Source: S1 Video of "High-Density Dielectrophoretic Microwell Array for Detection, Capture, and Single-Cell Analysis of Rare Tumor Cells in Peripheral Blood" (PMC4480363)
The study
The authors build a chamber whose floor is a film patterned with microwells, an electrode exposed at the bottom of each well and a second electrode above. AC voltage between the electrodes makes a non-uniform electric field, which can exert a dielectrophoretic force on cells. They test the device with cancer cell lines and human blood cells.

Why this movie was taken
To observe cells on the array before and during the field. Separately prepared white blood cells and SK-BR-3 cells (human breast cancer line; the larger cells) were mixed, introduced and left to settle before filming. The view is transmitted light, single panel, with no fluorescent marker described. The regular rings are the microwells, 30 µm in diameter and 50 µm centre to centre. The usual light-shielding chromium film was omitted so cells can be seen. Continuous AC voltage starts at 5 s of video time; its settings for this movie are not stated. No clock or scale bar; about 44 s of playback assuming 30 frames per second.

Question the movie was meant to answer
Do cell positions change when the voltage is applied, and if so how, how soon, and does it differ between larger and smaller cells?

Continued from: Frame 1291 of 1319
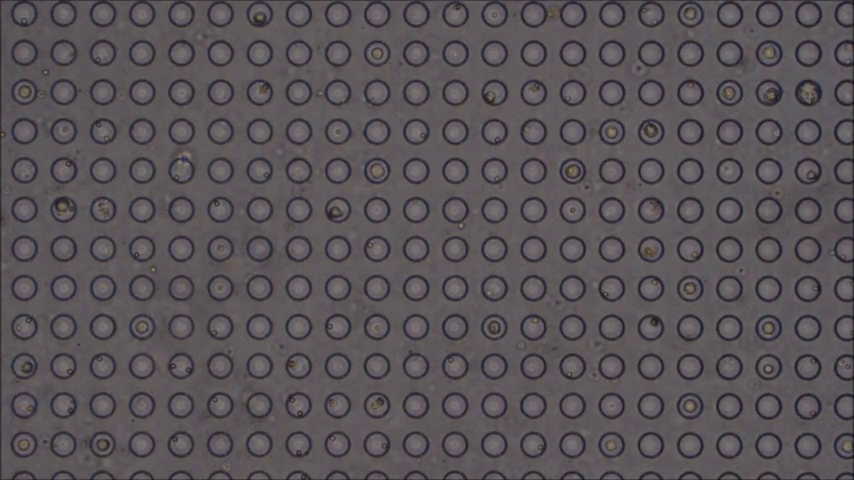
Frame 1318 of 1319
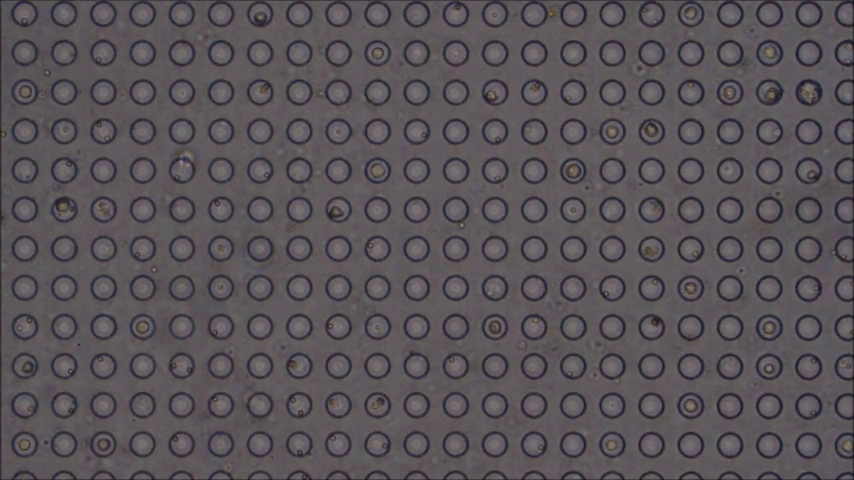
The cells end the movie in their trapped arrangement, with no clear capture or release in this last 0.9 s. Probable SK-BR-3 cells and the clump keep their wells, and the large cell that had just entered holds inside its well beside the small one, so that step was a lasting capture. The small body midway between wells and the other loose bodies near the floor move no more than about 1 µm, too little to separate slow creep from residual drift.

Over about 38 s of field, both size classes moved toward the wells, as positive dielectrophoresis predicts. Settled large cells were captured within about 1 s, the clump within about 2.5 s, and one large cell only after 35 s, probably because it was still sinking. Half the small cells, those close to a rim, were in within 0.7 s; most of the rest took up to 4 s and a few stragglers far longer. From equal distances large cells arrived several times sooner, which size could explain, though membrane properties and adhesion may contribute. The field therefore concentrates cells without visibly selecting tumour cells. Because the voltage stays on and flow is weak, trapping strength and reversibility remain untested.

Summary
Cells polarise in an AC field, and a non-uniform field then pulls on the induced dipole. Cells that are more polarisable than their medium move toward strong field, apparently at the wells here (positive dielectrophoresis). Until about 5.8 s, settled cells held still and only floating bodies drifted. Then cells of both sizes moved almost together into nearby wells. Of 17 isolated large cells I could follow, probably SK-BR-3, 14 were inside by 6.4 s, some after about 20 µm in 0.6 s; the three nearest midpoints between wells entered by 6.8 s and a clump by about 8.2 s. Of 38 small bodies, probably white cells, the 19 that started nearest a rim were also in by 6.4 s, and 35 by 9.9 s. Most stopped just inside rims.

Small stragglers crept in one by one until about 36 s. The last capture, at 41–42 s, was a large cell that began as a blur above the floor, sank into focus while drifting, then accelerated into a well that already held a small cell. I saw no release.

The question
Yes: cells moved into wells, in many directions, so flow does not explain it. The movie answers clearly on direction and well on onset and size. Frames 1–172 give the baseline and 172–175 the onset, about 0.8 s after the stated 5 s; a small error in voltage timing or frame rate could explain that gap. Frames 175–205 show capture of settled single large cells and 229–244 the clump. Small cells within about 8 µm of a rim entered just as early, in frames 175–199; those 9–15 µm out entered mostly at 196–298, with stragglers at 349–373, by 406, 580–634, 679–694, 988–1009 and 970–1072. From the same 9–12 µm, large cells took 0.3–0.6 s and small ones mostly 0.8–4 s. Starting distance and size therefore both matter; identity, membrane properties and adhesion remain uncontrolled. Both classes are captured, so the field is not visibly selective. In a related electroactive microwell device, positive dielectrophoresis likewise trapped a prostate cancer line and a leukocyte-like line together (PMC4641639).

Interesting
1. Small cells rest at rims, while single large cells sit centrally. One small cell even moved from a well's centre out to its edge. The field may peak at the film edge, with larger cells averaging over it or being confined by the well. The pattern is fairly sure, the cause is not. Test with beads of graded size, field modelling and switching the voltage off.

2. Occupied wells still take cells, and touching pairs in wells merge into one outline. Induced dipoles may attract cells and stack them vertically, so white cells could be captured alongside tumour cells. Late entry is sure, stacking only probable. Test with two-colour labels and confocal sections, comparing capture rates in empty and occupied wells.

3. Delay mostly reflects position. Creep near 1 µm/s far from a rim turns into a crossing that often takes only tenths of a second, though some bodies linger on the rim. The late large cell hung about 10 µm from a rim for many seconds without being drawn in, then was captured after it had sunk into focus. Height is the likeliest cause, with a near-balance between two wells at the end; I am fairly sure it was sinking, less sure how much each contributed. A few bodies never enter and may be dying cells, debris or stuck. Test with tracking of height, longer settling before the voltage, viability dye and an anti-adhesive coating.

